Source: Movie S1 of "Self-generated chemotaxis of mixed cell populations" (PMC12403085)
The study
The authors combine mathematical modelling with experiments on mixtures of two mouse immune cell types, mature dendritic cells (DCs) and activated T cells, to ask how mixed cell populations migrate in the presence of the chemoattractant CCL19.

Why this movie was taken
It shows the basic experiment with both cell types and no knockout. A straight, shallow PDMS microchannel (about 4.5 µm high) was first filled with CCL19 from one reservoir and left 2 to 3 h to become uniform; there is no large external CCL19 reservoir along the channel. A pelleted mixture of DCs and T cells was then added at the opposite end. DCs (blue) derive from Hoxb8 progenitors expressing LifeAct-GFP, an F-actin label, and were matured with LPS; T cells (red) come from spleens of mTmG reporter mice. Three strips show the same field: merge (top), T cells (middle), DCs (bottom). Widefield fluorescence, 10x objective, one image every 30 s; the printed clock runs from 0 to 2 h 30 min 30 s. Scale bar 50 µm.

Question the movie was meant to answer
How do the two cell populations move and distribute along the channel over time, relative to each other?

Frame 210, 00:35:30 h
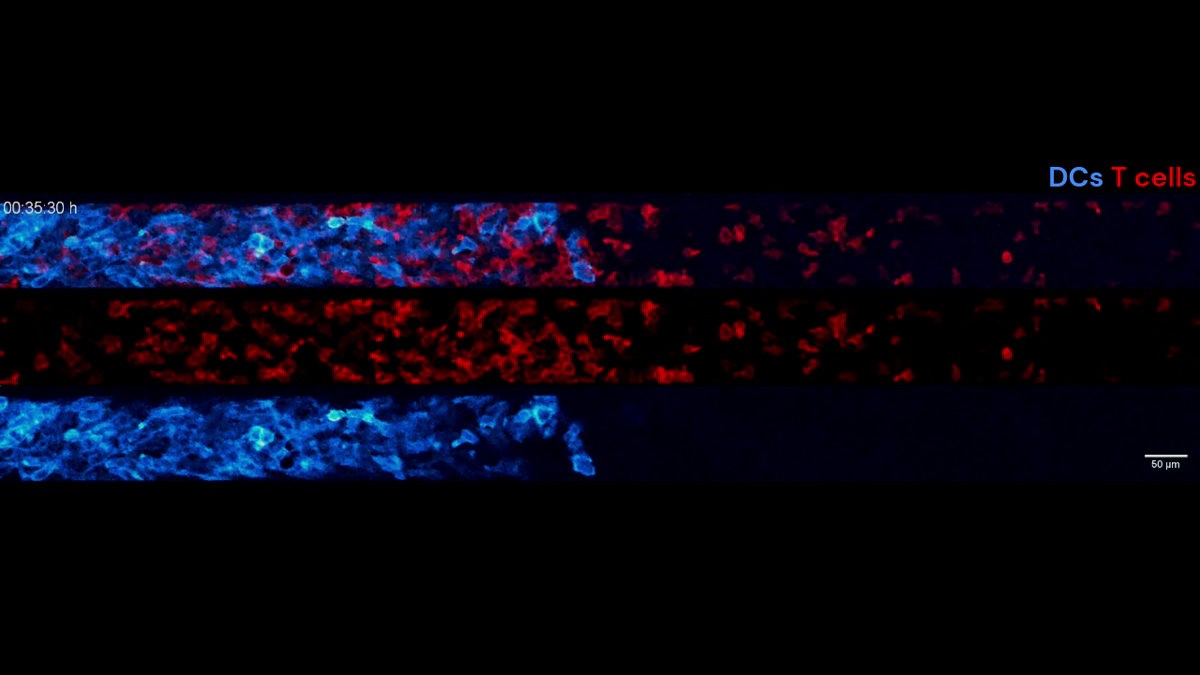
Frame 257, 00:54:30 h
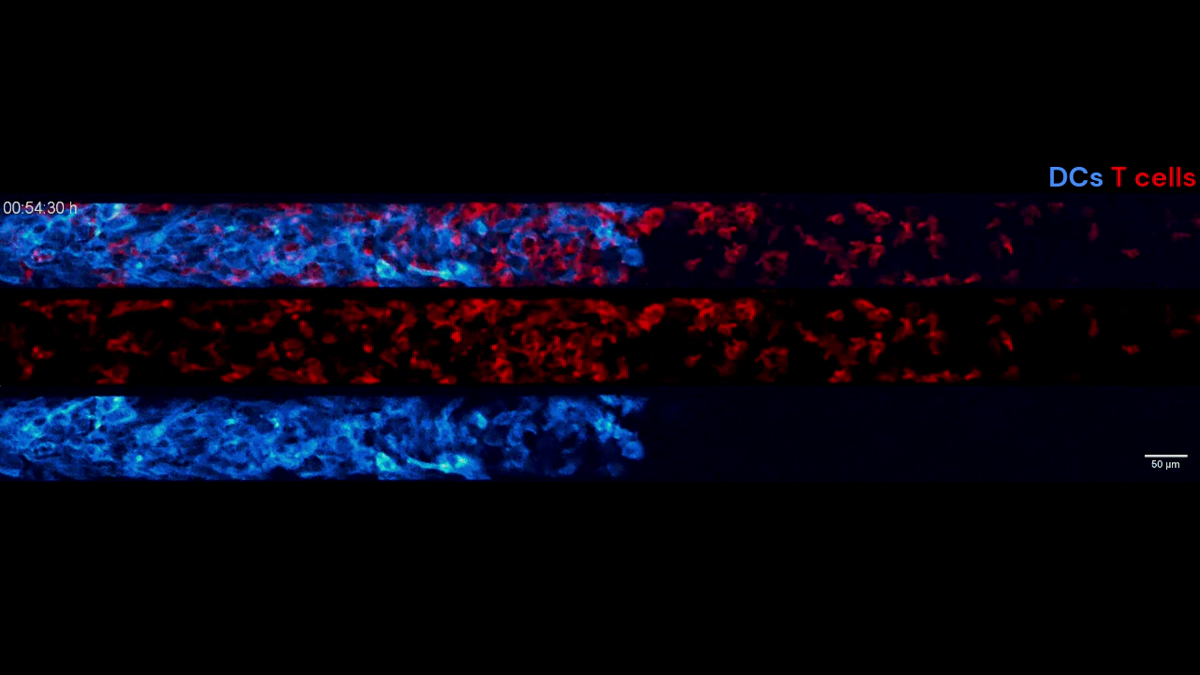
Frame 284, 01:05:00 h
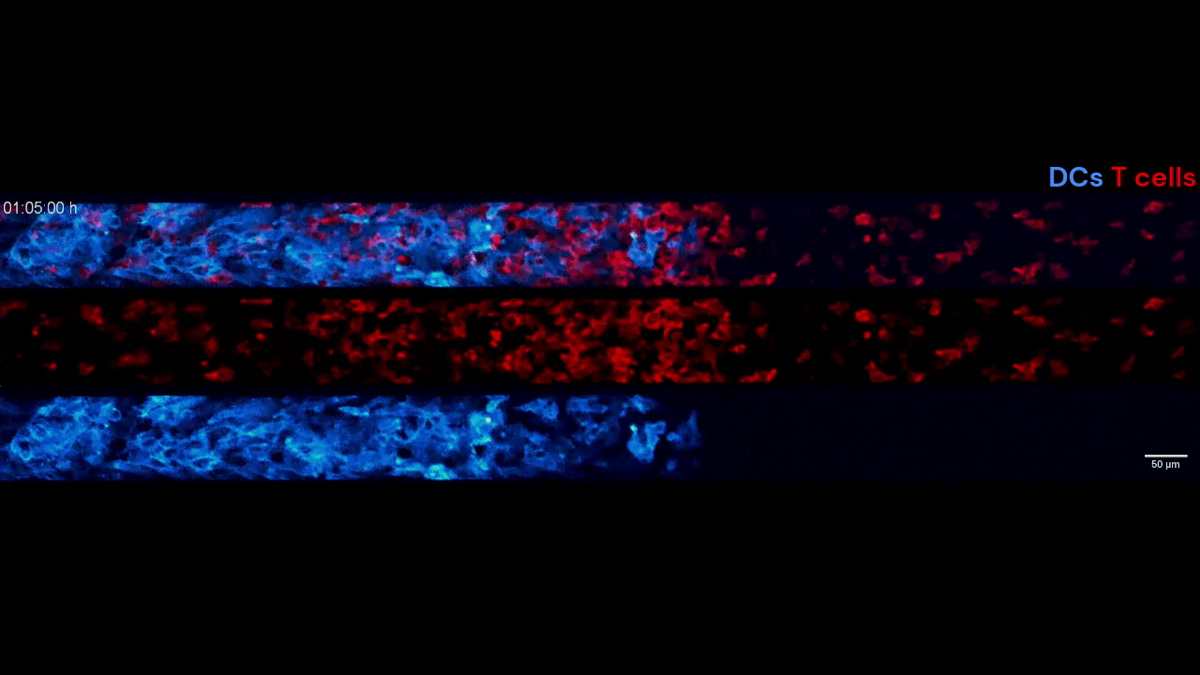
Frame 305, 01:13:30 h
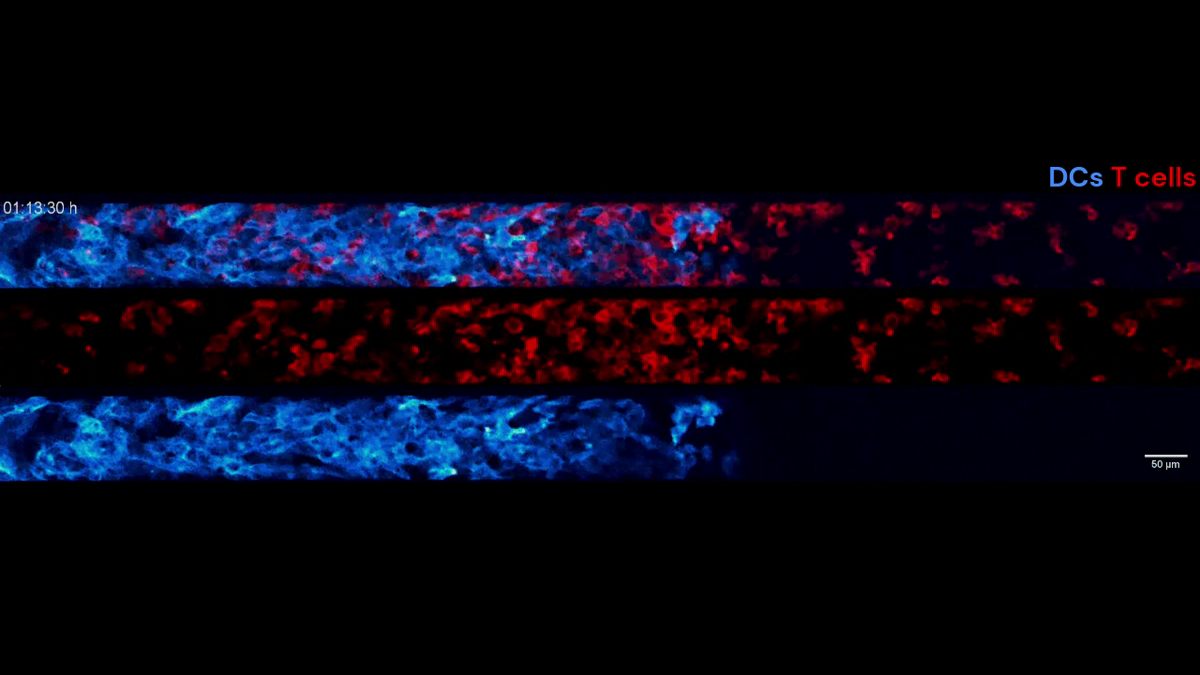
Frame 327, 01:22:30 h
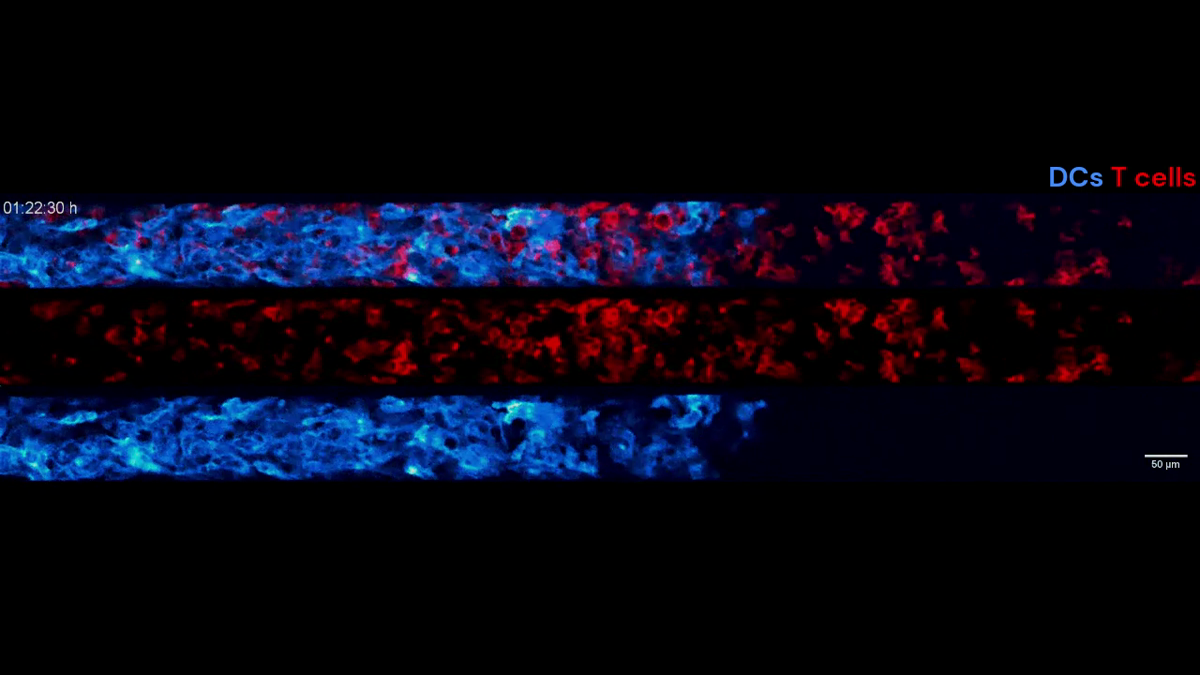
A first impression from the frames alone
Cells ahead of the front run back toward the presumed CCL19 sink, opposite to a depletion gradient. Seen in frames and measured in the notes: a lone DC returns about 115 µm to the front; a dim DC far ahead covers over 150 µm backward at about 14 µm/min, faster than most forward DCs; T-cell groups return together over 80-150 µm at 15-20 µm/min (about 00:22-00:32, 00:55-01:01, 01:26-01:30). Established: a depletion gradient points away from the consuming cells, so CCR7 chemotaxis should never steer a cell back toward them. Inference: my notes treated these returns as support for a shared gradient, but such a gradient can at best fail to act ahead of the edge. Either the returns are random runs with long persistence, or the column adds an attraction: contact, a secreted factor, or a local CCL19 minimum made by T cells further ahead. Group reversals look more correlated than independent random walks would give, but this was not tested.

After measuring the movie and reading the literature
Cells ahead of the front often run back
Immune cells that get ahead of the moving dendritic-cell column often run back towards it; T cells filmed alone make equally long backward runs, so no pull from the column is needed, although these movies cannot exclude a weak one.

First, what could not be settled. CCL19 was not imaged, there is no matched T-cell control, and only three DC-channel objects far ahead exist in two movies. Attraction to the column therefore cannot be excluded, and the comparison with T cells alone came out mixed.

Seen: in Movie S1, 2 of 2 dendritic cells (DCs) far ahead at the start turn and rejoin the front, one after about 100-120 µm back, the dim one after about 285 µm at 10-16 µm/min. T cells ahead also run back, in 23-43% of moving steps depending on distance. Drift is unlikely, since still cells sit among them, and time-reversed tracking agrees.

Group returns are not shown. In the named windows 18 of 40, 8 of 21 and 5 of 20 cells go back. Matching turns are 7 pairs against 5.7 by chance, but a spike-in shows this test finds synchrony reliably only when about 75% or more of turns are synchronised. Zone correlations resemble T cells alone, with one of five pairs at p=0.03. A bin test was positive but inflated by fragments.

A depletion gradient biases a walker without forbidding backward runs. T cells alone (S3) run back up to 290 µm, and 59 of 1,600 fragments exceed 80 µm. A single dim object in the knockout movie, taken as a CCR7-null T cell, also returns. Over 100 µm ahead in S1 there are 20 turns back in 494 min and 15 turns forward in 268 min, no detectable bias to the column.

Measurements against this reading: S1 cells far ahead turn back 2.73 times as often as S3 overall, though not significantly more than far, early S3. S3 is itself biased forward four-fold and its cells are more persistent, so it is an imperfect reference. The strong forward turning at the DC edge (25 in 185 min) is not significantly stronger than far ahead, nor than in S3, so I do not claim the edge gradient causes it. Mean velocity is most forward farthest out. DC returns are fast against the paper's under-agarose DCs, although the one far DC in S2 moved about as fast, forward, and never returned.

The paper already explains cells ahead by flat gradients and random motility, and Fig. S6D,E plots the inferred response falling to near zero for DCs and about 1 µm/min for T cells ahead. Human T cells in CCL19 were known as biased random walkers (PMC8033042). What remains new is only a single-cell count.

Verdict: returns real; coordination unproven; random persistent runs about 75% likely, attraction about 13%.

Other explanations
(a) Attraction to the column (contact or secreted factor), about 13%. For: 2 of 2 far DCs return in S1; S1 T cells turn back more often than S3 overall. Against: backward share falls towards the edge (0.43 at 100-200 µm to 0.29 at 0-50); long backward runs occur without DCs; 0 of 1 far DC returns in S2. The decisive tests (conditioned medium, CCR7-deficient DCs, fluorescent CCL19, matched T cells) cannot be run from these movies.
(b) Crowding or contact reversals shortening runs in S1, about 6%: fits lower persistence and more turning both ways than far S3; not tested.
(c) CCL19 minimum made by T cells further ahead, about 3%: T cells are sparsest ahead and the paper treats them as non-consumers; untested.
(d) Flow or drift, under 2%: cells stay within 6-18 µm for 12-24 min while others run both ways.
(e) Tracking error, about 1% for the returns: time-reversed tracking gives backward share 0.121 vs 0.126 and kymographs show the streaks. Turn rates in the dense edge are less secure.

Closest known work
PMC12403085 (opened): nearest; same experiment, same explanation (random motility, flat gradient ahead, Fig. S6D,E). Left as new: only the direct single-cell count of returns and turn rates.
PMC8033042 (opened in passages): human T cells in CCL19 make a largely chemokinetic biased random walk, similar in uniform CCL19. Differs in species, under-agarose assay and absence of a travelling DC front.
PMC4794234 (opened in passages): self-generated gradients guide only the leading wave, with persistent biased random walks; undirected cells are behind it, here ahead.
PMC7066204, PMC6797211: abstract openings only. The 2023 sensor-and-sink paper (ref. 8) was not found and not read.

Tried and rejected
First tracker lost fast cells, replaced by patch matching with a time-reversal check. Claim that the DC edge specifically turns cells forward: dropped, since edge/far 2.36 [0.96-6.03] and edge/S3 0.82 [0.41-1.82]. Claim that S3 is an unbiased reference: dropped (4.00-fold forward turning). Claim of no synchrony: narrowed to no strong synchrony after the spike-in control. The 5-min bin test was positive but counts fragments of one cell repeatedly. S3 pair correlation of 0.45 below 20 µm discarded as possible split detections. Following of the S2 knockout cell failed except at 28-38 min; the rest is by eye.

